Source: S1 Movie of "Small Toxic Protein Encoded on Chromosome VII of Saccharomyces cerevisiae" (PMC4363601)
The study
The authors examine sORF2, a small unannotated open reading frame in the 3′ region of DIE2 in the budding yeast Saccharomyces cerevisiae, and test what its expression at high level does to the cells.

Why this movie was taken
To follow individual cells after sORF2 is switched on from the galactose-inducible GAL1 promoter. Two strains carrying plasmids were mixed at about 10:1: cells with P_GAL1-sORF2 (no fluorescent marker) and cells with P_GAL1-GFP (green when the GAL1 promoter is induced, used to monitor induction). They were grown in glucose medium, then moved to galactose medium in a microfluidic chamber. Single panel: transmitted-light image in grey with GFP fluorescence overlaid in green. One frame every 5 min; the printed clock (days:hours:minutes:seconds) runs from 0 to about 28 h 40 min. Scale bar 25 µm.

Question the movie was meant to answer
How do the growth and appearance of cells carrying P_GAL1-sORF2 compare over time with those of cells carrying P_GAL1-GFP after transfer to galactose?

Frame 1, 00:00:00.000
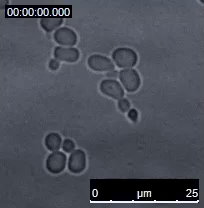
These are budding yeast, each of which grows by directing secretion and new wall synthesis into a bud that enlarges, receives a nucleus and separates from its mother. Their GAL1 promoter works as the switch. From other work, glucose keeps it off through the Mig1 repressor and by limiting galactose uptake and Gal4 levels. Once glucose is gone, galactose acting through Gal3 relieves Gal80's inhibition of Gal4, and transcription rises strongly, often after a lag of hours as cells change their metabolism. Here that switch drives either sORF2 or GFP, so the GFP strain reports when induction occurs and serves as a neighbouring control for whether high sORF2 levels alter growth or form.

At time zero the cells still look like a population grown in glucose: smooth ovals about 4–6 µm long, in small clusters, with several small cells against larger ones that are probably buds or recent daughters, suggesting active division before the shift. No cell shows GFP, as expected before induction, so the two strains cannot yet be told apart; at 10:1, most are probably sORF2 carriers. One small, dark, pointed body at the end of a chain may be a shrunken or dead cell, which would predate any sORF2 effect.

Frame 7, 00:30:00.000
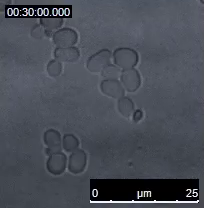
The cells are still proliferating, and growth goes mainly into buds while the mothers change little. This fits polarised secretion, in which actin cables guided from the Cdc42-marked site carry vesicles of membrane and wall enzymes into the bud. The bud at the end of the left chain widens from about 2.5 to nearly 4 µm. A new bud appears near the topmost cell within five minutes and swells steadily, and a small one emerges late between the left-hand cells of the lower group. The small cell wedged within the central cluster expands enough to tilt its elongated neighbour, so turgor-driven growth is pushing cells apart.

No GFP is visible, so the reporter gives no sign of GAL1 induction yet. This growth probably runs on glucose-era proteins and reserves, though residual glucose is possible. The dark body does not enlarge, supporting its being dead or arrested. The cells' paler look is probably a focus change, as their outlines remain intact.

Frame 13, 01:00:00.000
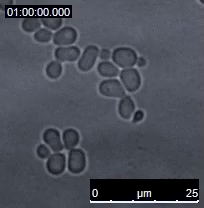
The yeast are still starting new division cycles, with no visible GAL1 output. Two cells in the central cluster bud at almost the same time: the largest cell shows a bud on its free side by about 50 minutes, as another appears at the tip of its elongated neighbour. The second probably belongs to the elongated cell, since yeast normally make one bud per cycle. Both reach roughly 2–2.5 µm by one hour, and as its bud fills the gap, the elongated cell swings upright toward the left chain.

In other work, buds emerge some 15–20 minutes after G1 cyclin–Cdk1 commits cells at Start, so these two probably committed after recording began, still on stored or residual nutrients. Earlier buds keep growing: the lower group's reaches about 3 µm and the topmost group's about 4 µm, while the left chain's end bud nearly stops, perhaps approaching division.

Without GFP, the strains remain indistinguishable, and nothing yet suggests sORF2 toxicity. The dark body stays inert.

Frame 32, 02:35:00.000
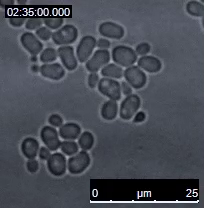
The yeast are completing division cycles and starting new ones at close to the pace expected in glucose. The large central cell and its elongated neighbour, which budded together at about 50 minutes, each show another bud by about 2 h 20 min, a cycle near 90 minutes. The elongated cell buds again at the same end, which supports its being the earlier bud's mother. The lower group grows from five bodies to ten, counting buds.

Mothers re-enter the cycle ahead of daughters. The left chain's mother rebuds by 1 h 50 min, whereas its former bud first enlarges and buds only near 2 h 20 min. In other work, small size and daughter-specific Ace2/Ash1 repression of CLN3 delay Start.

Reserves alone would hardly sustain such rapid cycles, so residual glucose now seems more likely. It would also keep GAL1 repressed, matching the absence of GFP. Normal growth therefore cannot yet be read as tolerance of sORF2.

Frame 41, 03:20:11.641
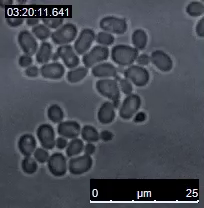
The yeast are entering another round of budding at nearly their earlier pace, still without visible GAL1 output. The lower group goes from ten bodies to thirteen; all three new buds are visible by 3 h 05 min and then enlarge. In the central cluster a new bud between the large cell and its right-hand neighbour pushes that neighbour outward. Older buds mature: both small buds on the left chain reach about 3 µm, and the large cell's earlier bud lengthens to about 4.5 µm.

One nearly full-sized bud swings sideways about its mother's end between 3 h 10 min and 3 h 20 min. Its neck has probably loosened as septum-degrading enzymes such as Cts1 act after cytokinesis, although neighbour pressure or a flow change could also turn it.

The new outer bud looks as dark as the inert body, so darkness alone is not evidence of death; lack of growth is. With no GFP, sORF2 tolerance remains untested.

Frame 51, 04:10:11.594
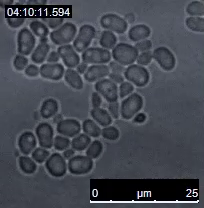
The yeast are starting another round of budding, with no visible GFP and so no evidence yet that GAL1 is on. The topmost cell buds by 3 h 30 min. Two more buds grow in the gap at the lower end of the central cluster, probably one from each facing cell, and reach about 3.5–4 µm long, pushing those cells apart. The lower group goes from thirteen bodies to seventeen. It doubled between 1 h and 2 h 35 min but has gained only about 70% in a similar time since. That may reflect small daughters delaying Start or early nutrient limitation, but the numbers are too few to tell.

The lower group's dark outer bud widens from about 3 to 4 µm and pales, confirming that it is alive, while the inert body still does not grow.

One cell at the edge of the upper colony swings through most of a right angle as a bud appears beside it. Its attachment has probably loosened after septation, letting neighbour growth turn it. Tolerance of sORF2 remains untested.

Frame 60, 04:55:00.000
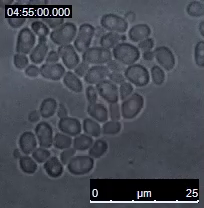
The yeast are still enlarging existing buds, but fewer are starting new ones, perhaps the first sign that glucose is running short. The lower group stays at seventeen bodies, although buds beside its uppermost cell grow from about 1.5 to 2.5–3.5 µm and one in its interior reaches about 3.5 µm. A new bud appears on a small upper-colony cell by 4 h 40 min. Less than one cycle has passed, so partly synchronous division could also explain the pause.

One large cell at the lower group's edge abruptly becomes strongly refractile by 4 h 20 min, shows an inner contour at 4 h 30 min, loses the refractility by 4 h 40 min and ends smaller, about 4.6 µm long instead of 5.4 µm. It has probably lost water and turgor, perhaps dying, though tilting or an overlying cell remains possible. With no GFP, sORF2 cannot be blamed.

The inert body vanishes within five minutes, by 4 h 15 min, probably carried off by flow. At 4 h 30 min the large central cell's right-hand daughter loses its own nearly full-sized bud from the gap where it grew, and a cell of the same size now lies against that daughter's outer end. The bud probably finished septation and swung round its mother, who starts another bud at the vacated pole by 4 h 35 min. So at least this lineage is still cycling.

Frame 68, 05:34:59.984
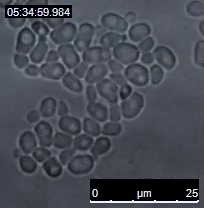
The yeast have nearly stopped growing, which strengthens the idea that glucose has run out and they are in the lag before galactose metabolism. Over 40 minutes, almost half a former cycle, the lower group shows at most one possible new bud, under its right-hand cell. The topmost cell's bud stays near 2.3 µm, and the small bud between the right-hand cells widens only from about 2.4 to 2.9 µm. Buds pausing along with mothers suggests limited energy or biosynthesis rather than a block at Start alone.

A large cell at the upper colony's left edge, which held two small pale spots at about 4 h 25 min, holds one large pale compartment by 5 h 10 min. This is probably a vacuole after fusion. In other work, starved yeast fuse their vacuoles into one (PMC11062380), and glucose starvation swells the vacuole from about 25 to 40% of cell volume (PMC4811765).

Faint GFP may be starting: a weak signal tints that small bud by 5 h 15 min, then the topmost cells and some right-hand neighbours by 5 h 30 min. It is near the colour noise.

A small cell in the lower central cluster shrinks and turns strongly refractile between 5 h 10 min and 5 h 20 min, probably having lost water and perhaps dying. sORF2 toxicity is possible, but starvation stress is too.

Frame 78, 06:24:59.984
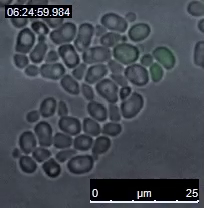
The yeast have switched on GAL1: GFP becomes unmistakable in the cells along the right side of the upper colony. The outer cell and the small cell beneath it brighten first, from about 6 h. The large inner cell and the upper-right cell follow by 6 h 25 min, while the small bud stays faint. Since GFP must fold and mature, transcription probably began somewhat earlier. All four trace back to the large inner cell: the outer cell is its bud from 50 min, the upper-right cell its bud from 2 h 15 min, and the small cell is probably the outer cell's bud from 2 h 50 min. The cluster is therefore probably one lineage that inherited the GFP plasmid, and uneven brightness may reflect copy number or timing. The topmost cell's earlier tint was probably noise, as it does not brighten.

The lower group and most other cells stay unlabelled. They are probably sORF2 carriers now inducing too, though plasmid loss or delayed induction is possible. One unlabelled upper-colony cell abruptly gains dark cytoplasm around a large pale compartment between 6 h 10 min and 6 h 15 min.

The small unlabelled bud at the large inner cell's pole disappears by 5 h 55 min, probably detached and carried off by flow. By 6 h 15 min a faint body about 1 µm across stands at that pole, perhaps a new bud. Otherwise no clear new buds form in either class, so the shared pause still points to the metabolic shift, not sORF2.

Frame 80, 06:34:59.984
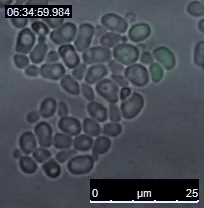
The GAL1 switch stays on in the same four GFP cells, and one of them may already be re-entering the division cycle. The faint body at the large inner cell's pole becomes easier to see and reaches about 1–1.5 µm by 6 h 35 min. Because it sits where that cell's last bud came off, it is probably a new bud, though it is partly out of focus. GFP rises modestly in the outer and upper-right cells, fitting continued synthesis and maturation of the reporter. The small cell and the large inner cell change little, and the older small bud remains faint. No further cell clearly lights up.

No other cell, GFP or unlabelled, clearly buds or enlarges over these ten minutes, which is too short to show slow growth. GAL1 transcription can precede regrowth, because the cells must still build up galactose transport and the Leloir enzymes. In other work, yeast moved from long growth in glucose to galactose stop growing abruptly and wait for hours (PMC5293160). The shared pause therefore still gives no evidence of sORF2 toxicity.

A dark granule stands out and shifts slightly inside a rounded compartment of a large unlabelled central cell. This is probably a particle moving in the vacuole, such as polyphosphate or autophagic material, though focus affects how clearly it shows.

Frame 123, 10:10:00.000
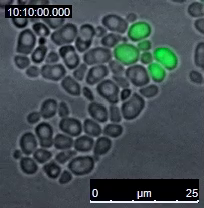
The GFP yeast are sustaining strong GAL1 output and slowly growing again, while most unlabelled cells stay arrested, so the two classes now visibly diverge. GFP rises steadily in all four cells, most in the outer cell and the small one beneath it, which widens from about 3 to nearly 4 µm. The bud at the large inner cell's pole grows to about 3 µm by 9 h, then slows. The outer cell's small bud stays dim, so it has probably separated from its mother; shared cytoplasm would let GFP diffuse in.

The lower group's cells scarcely enlarge in 3.5 hours. A small body appears at its lower edge, already about 3 µm across, between 9 h 55 min and 10 h. That is too fast for budding, so it was probably carried in by flow. Two unlabelled cells that appear elsewhere by 8 h 40 min probably came the same way; one settles just below the GFP cells.

Two unlabelled cells shrink and darken, one centrally by about 8 h 20 min and one on the left by 9 h 35 min, probably losing water. This fits sORF2 toxicity, but failed galactose adaptation remains possible: in other work, after long growth in glucose only the minority of cells that induce the GAL genes resumes growth (PMC5293160). The GFP cells seen here are also probably one lineage.

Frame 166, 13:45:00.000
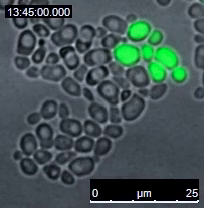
The GFP yeast are now dividing again on galactose, while most unlabelled cells stay arrested, so the divergence widens. The outer GFP cell starts a bud at its free end by about 11 h 30 min, and it reaches about 3.4 µm by 13 h 45 min. Another bud emerges in the central gap by 11 h 45 min, lying closest to the inner pole of the small GFP cell, which is probably its mother, and brightens as it fills to about 4 µm long. Both buds brighten as they grow, as expected when GFP diffuses through an open neck. GFP keeps rising, most obviously in the large inner cell, so GAL1 output is sustained. Of the two dim small cells, the large inner cell's recent bud is gone by 12 h 35 min, probably carried off by flow; the older one remains and moves up beside the upper-right cell.

The lower group neither buds nor enlarges visibly. One central unlabelled cell gains dark cytoplasm at both ends of a pale compartment from about 11 h 15 min to 12 h, perhaps from vacuole enlargement or water loss. This supports sORF2 toxicity, although failed adaptation remains possible. Arrest is not universal: the unlabelled cell that arrived below the GFP group carries a small body by about 12 h 25 min that enlarges, probably a bud. This newcomer may have low sORF2 or no plasmid.

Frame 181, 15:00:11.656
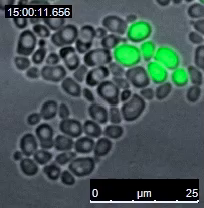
The GFP yeast grow only slowly, so galactose supports far slower cycles than glucose did. Over 75 minutes, close to a full cycle on glucose, the outer cell's bud widens only from about 3.4 to 3.7 µm, the bud in the gap broadens slightly, and no new bud appears. GFP stays bright, but its display is near its ceiling, so further GAL1 output can no longer be compared between bright cells. The dim GFP cell beside the upper-right cell disappears between 14 h 50 min and 14 h 55 min, too abruptly for loss of fluorescence alone; it was probably already separated and carried off.

The lower group still neither buds nor enlarges, consistent with sORF2 toxicity, and a second central unlabelled cell gradually gains dark ends around a large pale compartment. Some unlabelled cells do grow, however. The small body on the newcomer below the GFP group widens from about 2.4 to 3 µm and pushes its outer neighbour away, supporting its being a bud. A pair from the adjacent right-hand colony also swings toward the GFP bud, and its smaller member enlarges to about 3.5 µm. These growers came from outside the main colony and may have lost the plasmid or express little sORF2; without a marker, neither can be confirmed.

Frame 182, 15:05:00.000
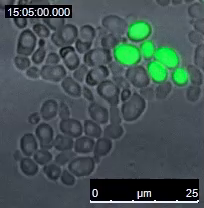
The yeast have not visibly changed state in these five minutes: the GFP cells stay bright, keeping their sizes and both buds, and the unlabelled cells neither bud nor enlarge. At the slow galactose pace, little growth would be expected in this time. Nearly all unlabelled cells, arrested or growing, pale together while keeping their positions and outlines. This is a focus shift, not lysis or loss of cell contents.

The shift does help in reading the arrested central cells. Several keep dark crescents of cytoplasm at one or both ends around a large, pale, rounded compartment, while their neighbours fade. The compartment is probably an enlarged vacuole pressing dense cytoplasm aside, so vacuole enlargement, perhaps along with water loss from the cytoplasm, now seems a better explanation for their refractile look than shrinkage alone. Starvation or stress, including sORF2 toxicity, could cause this, and the frames cannot separate them.

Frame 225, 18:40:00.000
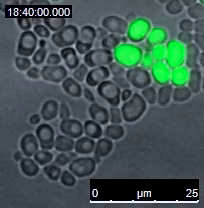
The GFP yeast have begun another round of budding on galactose, going from six visible bodies to eight. A small, dim body appears in the space between the large inner and outer cells by 16 h 45 min, and a brighter one lies beside the outer cell by 17 h 10 min. Both enlarge to about 3–3.5 µm long by 18 h 40 min and are probably buds, though their mothers are hidden. The dim one may sit out of focus. The older bud in the gap reaches about 4.3 µm and moves outward, probably already separated. Growth in this crowded space seems to turn the outer cell upright and flatten its sides. Buds near 12 h and again near 17 h suggest cycles of several hours.

The lower group still neither buds nor visibly enlarges, and individual cells deteriorate. The small bud still lying against its uppermost cell shrinks and turns dark and refractile at about 15 h 10 min, probably losing water. Another cell slowly gains a dark rim around a large pale compartment between 16 h and 17 h 30 min. Both fit sORF2 toxicity or starvation. Other outlines return with focus, so membranes have not grossly failed.

Unlabelled cells of the right-hand colony advance and press against the GFP cells; two small ones widen from about 2.2 to 2.9 µm, so at least some of this colony grows.

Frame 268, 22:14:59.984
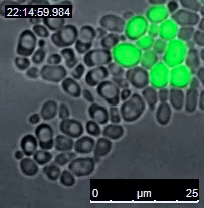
The GFP yeast are now dividing steadily on galactose, going from eight visible bodies to at least eleven. A faint new body appears between the upper-right and large inner cells by 18 h 55 min, then enlarges and brightens. Two more appear by 21 h 40 min as their neighbours spread outward. All three are probably buds, though crowding hides their mothers. Because new cells reach nearly the brightness of old ones instead of diluting it, GAL1 is probably still on.

The older dim body widens from about 2.7 to 3.7 µm without brightening. Besides poor focus, it may have separated with few or no plasmid copies and be diluting inherited GFP.

The lower group still forms no clear buds, and its damage increases. A left-edge cell turns dark around a large bright compartment between 20 h 55 min and 21 h 15 min, with little change in size at first. The smaller rimmed cell in the interior shrinks abruptly between 21 h 30 min and 21 h 40 min, probably losing water. Both may be dying. This supports sORF2 toxicity, although prolonged failure to use galactose could do the same.

Unlabelled cells outside that group differ. Just below the GFP cells, the newcomer moves outward as a probable bud grows behind it, whereas a small cell of the right-hand colony suddenly darkens and shrinks at 20 h 15 min.

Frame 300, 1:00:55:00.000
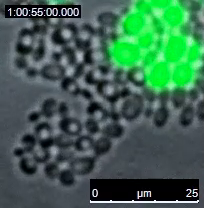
The GFP yeast keep dividing on galactose. The large cell on the right of the GFP group starts a bud on its outer flank between 23 h 10 min and 23 h 35 min. The bud is bright from the start, as expected with shared cytoplasm, and it lengthens from about 2.7 to over 4 µm by 24 h 55 min. A second, fainter body appears beside the dim cell in the central gap by 23 h 45 min, possibly another bud. The topmost GFP cell is pushed outward as the group expands.

The lower group still shows no clear buds or enlargement, so the contrast with the GFP cells continues and fits sORF2 toxicity. Its left-edge cell, which darkened earlier, now shrinks from about 4.9 to 4.1 µm long by 23 h 45 min, mostly before 23 h, and its bright compartment narrows, so it has probably lost water and may be dying. Below the GFP group, another unlabelled cell moves out about 3–4 µm with a smaller body behind it, either through its own budding or pushed by its neighbours.

The dark, bright-centred look of most unlabelled cells after 24 h, and the glow between GFP cells, come from defocus, so they are not evidence of death or GFP leakage.

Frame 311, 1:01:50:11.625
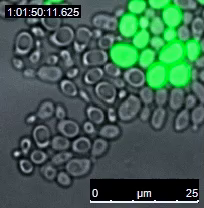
The GFP yeast start two more buds in these 55 minutes, so their cycles continue. One appears at about 25 h between the upper-right GFP cells and the large right-hand cell, and widens from about 1.5 to 2.8 µm. The other emerges by 25 h 10 min from the tip of a GFP cell in the middle of the group and grows from about 1 to 2 µm. Both are bright while small, as expected with shared cytoplasm. The bud on the right flank may widen slightly. Better focus resolves several dim cells with sharp edges among bright siblings, so they really do contain less GFP. Plasmid loss or low copy number with dilution now explains the dim central cell better than poor focus.

Unlabelled cells differ in internal organisation. Many arrested ones keep a thin rim or end-caps of cytoplasm around a large compartment at every focus, supporting vacuole enlargement. In the lower group, a left-hand cell that was evenly textured at 24 h 5 min joins them. A few tiny, uniformly refractile bodies are probably condensed cells. Paired unlabelled cells below the GFP group have more even cytoplasm; the right-hand ones move outward about 1 µm, and one carries a possible small new bud.

The lower group forms no clear buds. Its swollen vacuoles fit sORF2 stress, but prolonged starvation produces them too (PMC4811765).

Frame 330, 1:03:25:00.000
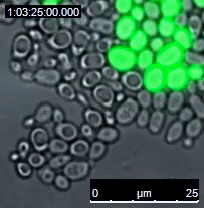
The GFP yeast start further buds, so strong GAL1 output in itself does not stop division. The right-hand cell of the lowest bright pair forms a bud by about 26 h 5 min to 26 h 20 min, which grows to about 3 µm within an hour and then slows. This outpaces the earlier galactose buds, perhaps because adaptation has improved. The two buds from about 25 h keep enlarging, one to about 3.5 µm and the other to nearly 3 µm, and the second then moves away from its mother's tip, probably separating. The older bud on the large cell's flank swings upward as it moves away; it has probably finished septation, about three hours after emerging. In the central gap, a new body grows to nearly 3 µm and pushes the dim cell aside. It becomes brighter than that cell, so a brighter hidden neighbour may be its mother.

The possible bud on a right-hand unlabelled cell is now confirmed, growing from about 1 to 2 µm as its pair moves outward, so this unlabelled minority keeps dividing. The lower group only drifts, without buds or changes in its swollen vacuoles, fitting stable arrest under sORF2, though failed adaptation remains possible.

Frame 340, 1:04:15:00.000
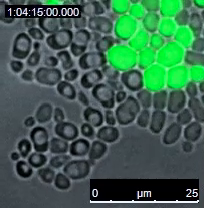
The GFP yeast stay bright, but no new bud is certain in these 50 minutes, which fits cycles of several hours on galactose. They pack closely with flattened sides, and the dim central cell is displaced toward the top of the group, probably by its neighbours' growth. Below them, the right-hand unlabelled pair moves outward almost 1 µm and its bud widens from about 2 to 2.5 µm, so that cell is still growing.

The lower group gains no buds and does not enlarge. A focus change by 27 h 35 min reverses the contrast: arrested cells show very dark cytoplasm around pale, large vacuoles, while the growing unlabelled cells look paler and more even. Arrested cytoplasm is therefore probably denser, perhaps from water loss alongside vacuole swelling. This fits sORF2 stress, or starvation, which in other work shrinks the cell by about 15% while the vacuole swells (PMC4811765). The tiny refractile bodies darken too, as does the growing bud, so refractility alone was weak evidence that they were dying.

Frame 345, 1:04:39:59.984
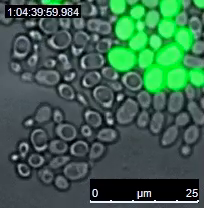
The GFP yeast are budding to the very end, while the lower group neither buds nor enlarges. A small bright body at the tip of a mid-group GFP cell becomes visible at 28 h 20 min and grows from about 1.1 to 1.8 µm by 28 h 40 min. The same tip formed a bud at about 25 h 10 min, so this cell's cycle on galactose is a little over three hours, about twice the 90 minutes seen at the start. The focus shift at 28 h 20 min could have hidden its first minutes. The growing unlabelled pair's bud does not measurably widen.

The focus reversal supports dense cytoplasm in the arrested cells: the same rims and end-caps turn from dark to bright around large compartments that look much like the medium. Sharp compartment edges suggest that many vacuoles have not ruptured, so these cells look arrested and vacuolated rather than lysed.

Overall, GFP cells resumed division after a long lag, while most unlabelled cells stopped, and some grew. This fits sORF2 toxicity, but without a sORF2 marker or unlabelled empty-vector control, failed galactose adaptation cannot be excluded.

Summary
Budding yeast grow by directing secretion into buds. GAL1, repressed by glucose and activated through Gal4 on galactose, drives either sORF2 or GFP here. From 0 to about 4 h the cells budded rapidly, with one cycle near 90 minutes and no visible GFP, so they were probably still using residual glucose. By about 5–5.5 h growth had nearly stopped across the colony, as expected in a metabolic lag. GFP became unmistakable in one cluster at 6 h to 6 h 25 min; these four cells trace back to a single founder. One probably began a bud at 6 h 15 min to 6 h 35 min, buds were plain by 12 h, and division continued to the end at 28 h 40 min, with one cycle of a little over three hours. The GFP display neared its ceiling from about 14 h. The lower unlabelled group, after growing from four bodies to seventeen by 4 h 10 min, barely grew again. Many arrested cells developed large, probably vacuolar compartments with dense cytoplasm at the rim, the first by about 5 h, and several shrank. The unlabelled cells that grew lay near the GFP group and came from newly arrived cells or the neighbouring right-hand colony.

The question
The movie answers this partly. Descriptively, the contrast is clear: GFP cells resumed division on galactose, while most unlabelled cells, probably sORF2 carriers, stayed arrested and became vacuolated (compare 4 h 10 min, 10 h 10 min, 22 h 15 min and 28 h 40 min). This fits sORF2 toxicity at high expression. The cause is less certain. All cells paused before GFP was clear, so the difference lies in failing to resume growth. sORF2 expression is not seen, no unlabelled empty-vector control is present, some unlabelled cells grew, and the GFP cells followed are probably one lineage. In other work, after long growth in glucose only the minority of cells that induce GAL genes resumes growth on galactose (PMC5293160). Failed galactose adaptation therefore remains possible. Widespread lysis is not evident.

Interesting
1. Arrested cells hold large compartments bounded by dense cytoplasm, visible through focus changes. The first appeared before clear GFP, and glucose starvation alone swells vacuoles and shrinks cells (PMC4811765), so this need not be specific to sORF2. I am fairly sure of the compartments, but not of their identity or cause. Vph1-mCherry or FM4-64, with an empty-vector strain and viability dye, would test this.

2. Some unlabelled cells beside the GFP group divide. One drifted in at about 8 h 40 min and others advanced from the right-hand colony, so they are not seen to escape arrest within the main colony. They may have lost the plasmid, express little sORF2, or tolerate it. Growth is certain; the reason is a guess. A constitutive plasmid marker and tagged sORF2 would distinguish these, and recovered growers could be sequenced or re-induced.

3. GFP cells pressed together, though probably one lineage, differ persistently in brightness, including dim cells among bright siblings. Plasmid copy number and dilution are likely, though induction noise is possible. The difference in signal is fairly sure. Comparing integrated and plasmid-borne reporters, with a second constitutive fluorophore on the plasmid, would separate copy number from promoter variation.

